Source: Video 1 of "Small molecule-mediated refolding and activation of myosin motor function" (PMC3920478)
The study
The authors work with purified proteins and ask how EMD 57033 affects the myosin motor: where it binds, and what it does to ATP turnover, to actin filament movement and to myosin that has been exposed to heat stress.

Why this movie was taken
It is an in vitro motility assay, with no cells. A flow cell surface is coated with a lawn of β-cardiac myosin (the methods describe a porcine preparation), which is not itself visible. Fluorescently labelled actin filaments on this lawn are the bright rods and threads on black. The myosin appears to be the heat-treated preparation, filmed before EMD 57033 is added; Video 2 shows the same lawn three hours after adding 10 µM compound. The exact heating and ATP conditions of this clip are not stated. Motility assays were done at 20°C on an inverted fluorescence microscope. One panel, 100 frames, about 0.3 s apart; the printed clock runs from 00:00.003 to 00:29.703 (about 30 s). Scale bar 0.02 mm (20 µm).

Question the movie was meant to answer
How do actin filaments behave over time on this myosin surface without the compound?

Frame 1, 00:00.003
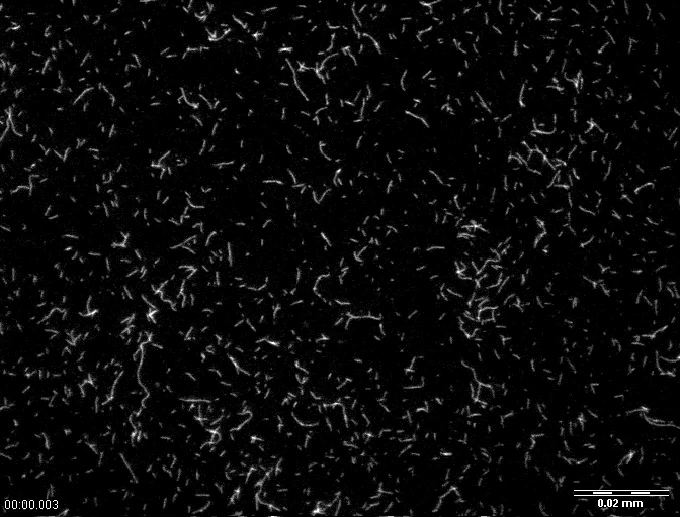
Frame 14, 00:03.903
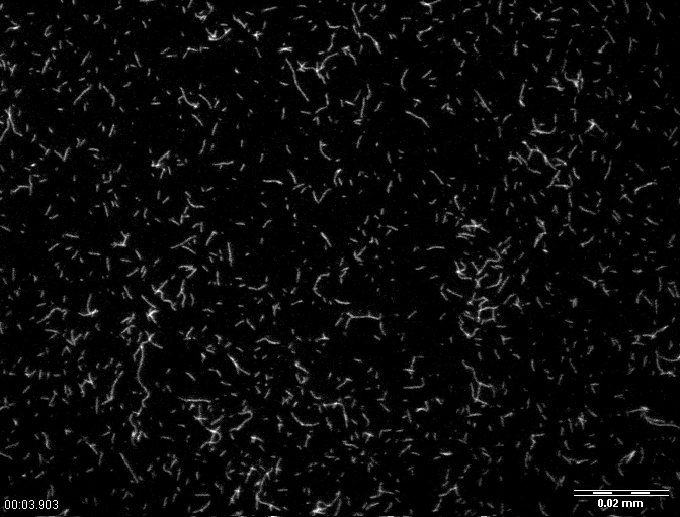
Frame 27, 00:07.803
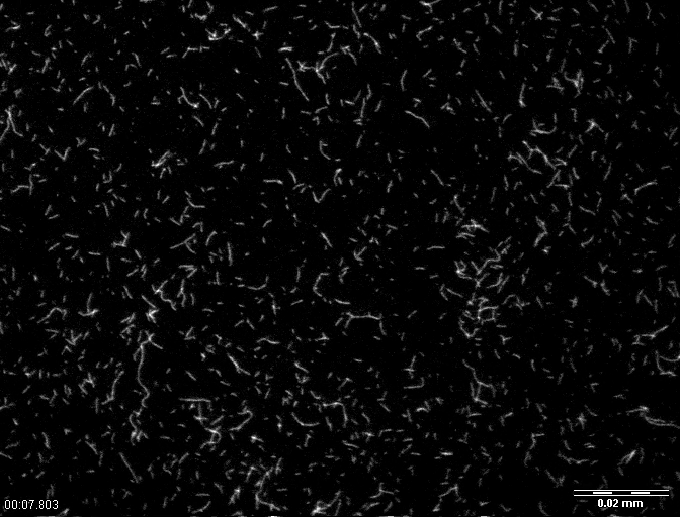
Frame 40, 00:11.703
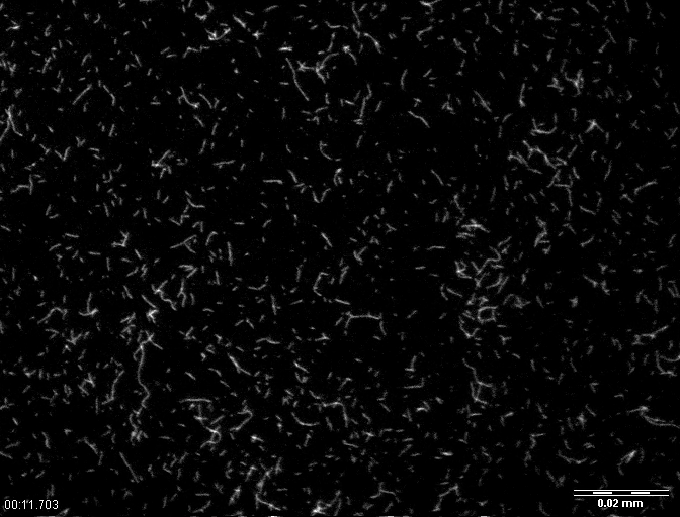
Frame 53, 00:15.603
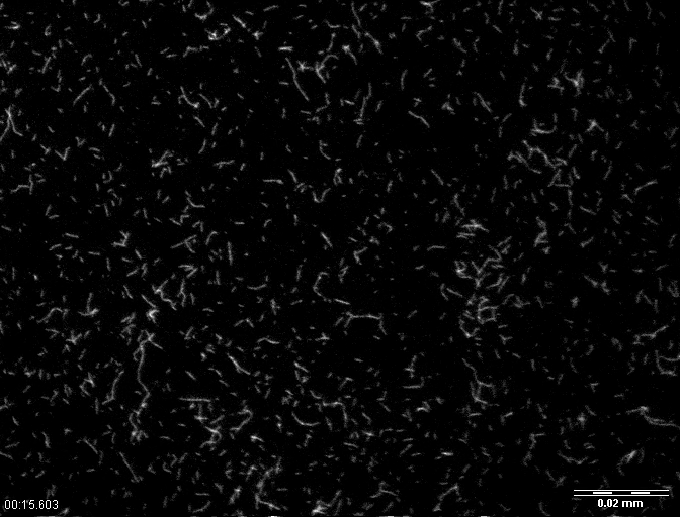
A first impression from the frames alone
A minority of actin rods creep one way along their own axes on a lawn that holds most actin still. The notes measure the fraction of isolated rods displaced more than 0.3 µm lengthwise as about 3% by frame 27, 9% by frame 40, 14% by frame 53, nearly a fifth by frame 66 and about a quarter by the end. Half of all rods move less than about 0.12 µm. Creep is typically 0.01–0.03 µm/s, runs in many directions and is mostly lengthwise. From known work, locked heads act as brakes on cycling heads, so this is probably a few working heads dragging filaments through slowly yielding tethers (inference). The heat-treated lawn would then be a high-friction motor surface, not a dead one. Diffusion along the axis or very low ATP could produce part of the creep.

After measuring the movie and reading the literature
Some actin rods creep on "inactive" heat-treated myosin
In one 30-second movie of a heart-myosin surface labelled catalytically inactive, most actin rods stayed put, but 41 of 339 tracked rods slid steadily along their own length at about 0.01–0.04 µm per second; what drives them was not tested.

The decisive tests, removing ATP or adding a myosin inhibitor, cannot be run on these movies. What follows is a firm observation in one field with an inferred cause.

Video 1 is captioned as actin attached to a lawn of catalytically inactive β-cardiac myosin. Most rods do stay put: the median lengthwise shift in 30 s is 0.10 µm. After correcting about 1 px of stage drift, 60 of 339 rods moved more than 0.3 µm along their axis, against 17 sideways. A stricter test, requiring both ends to advance and length to hold, leaves 41 of 339. A second tracker agrees for 40 of the 41, and 38 of the 41 have a still rod among their nearest neighbours. Median speed is 0.016 µm/s. Motion injected into still rods was always counted at 0.015 µm/s, in 18 of 60 at 0.010 and never at 0.005, so slower creep is missed.

Is it directed? Across all rods, unselected, lengthwise steps separated in time correlate at 0.19, against a shuffled limit of 0.027 and 0.025 sideways. Rods that barely moved in the first half (223) made no later progress. Limits: 13 of 57 first-half movers reversed, speeds form a continuum with no separate creeping group, and no persistence is detectable over 3.6 s. Directions are not significantly aligned and neighbours do not move together, so flow and drift are poor explanations.

Persistent axial motion, filament by filament, is what polar transport by myosin looks like. I give about 60% to a few surviving heads pulling against heads that hold on. Fig 4C shows about a third of basal ATPase left after heat, and loaded, untreated myosin runs at 0.01–0.03 µm/s in the paper's friction assay. Against this, Fig 4F's control is much lower and rod length does not matter. The brake itself is untested. Low ATP, or slow relaxation of strained tethers, remains possible.

With drug, Video 2 slides at a median of about 0.57–0.76 µm/s, roughly 35–50 times the strict creep speed, so the paper's main contrast stands. The creep is not mentioned in the passages read and falls below the velocity axis of Fig 4G.

Dead heads as obstacles are established (PMC6494787), and driver-plus-brake mixtures have been filmed (PMC5524339). What is left as new is a count and speed of creep on this heated lawn: a modest, unreported case of a known kind, and a caution about the word "inactive".

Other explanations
1. Low or exhausted ATP slowing the heads, without damaged brakes (about 20%). For: gives slow directed sliding; ATP is not stated; speeds are continuous, not two groups. Against: 223 rods with little first-half motion made no later progress, whereas a uniform slowing should move all rods. Rigor heads at low ATP could still hold a subset. Not excluded.
2. Passive relaxation of strained filaments or tethers (about 12%). For: all creep is under about 1.5 µm, some traces decelerate, and second-half progress averages less than first-half among first-half-selected movers (0.14 against 0.34 µm; part is regression to the mean). Against: selecting on the second half gives the mirror result (0.186 µm earlier), quarter steps of strict creepers are steady (0.129, 0.144, 0.113, 0.142 µm; group selected on net), directions not significantly aligned. Not excluded.
3. One-dimensional diffusion (about 3% as main cause). Against: unselected non-adjacent correlation 0.19 against a limit of 0.027. May explain the wobble of other rods.
4. Drift, focus, bleaching, segmentation (about 5%). Against: two trackers agree, sideways control flat, injection control, slanted kymographs beside straight ones. May account for some of the 19/60 that fail the strict test.

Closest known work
Nearest: PMC6494787 (passages opened): ATP-insensitive dead heads, from oxidation or partial denaturation, act as obstacles and lower the motile fraction. Same idea; differs in HMM with fast sliding and tracks limited to CV < 0.2; no slow creep in the passages read.

PMC5524339 (passages opened): HMM mixed with long-bound G680V myosin gives pauses and runs, and no sliding above 50% mutant. Same driver-plus-brake mixture; differs in fast intermittent runs.

PMC3920478 (source, opened): same motor under α-actinin load reaches similar speeds; the brake differs and creep on the heated lawn is not reported.

PMC11445438 (passages opened): assay deterioration lowers velocity and motile fraction; different cause. PMC3920479 (opened): commentary, no creep.

Left as new: a count and speed of slow directed creep (41/339) on this particular heat-treated, supposedly inactive lawn.

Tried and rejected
Stage drift and affine distortion (rejected). Shared flow, by direction alignment and neighbour correlation (no support). Length change or one-end bleaching (may explain up to 19/60 creepers, not the 41). Random walk: sign-shuffle null; raw 10-frame steps were inflated by blips (34 expected against 60 observed), so block averages were used. Regional focus (creep 15–20% in each quadrant). Rod-length dependence (none). A separate creeping group (not found, continuum). Persistence over 3.6 s (not detected in Video 1). Searches for creep on heat-treated myosin found no report.

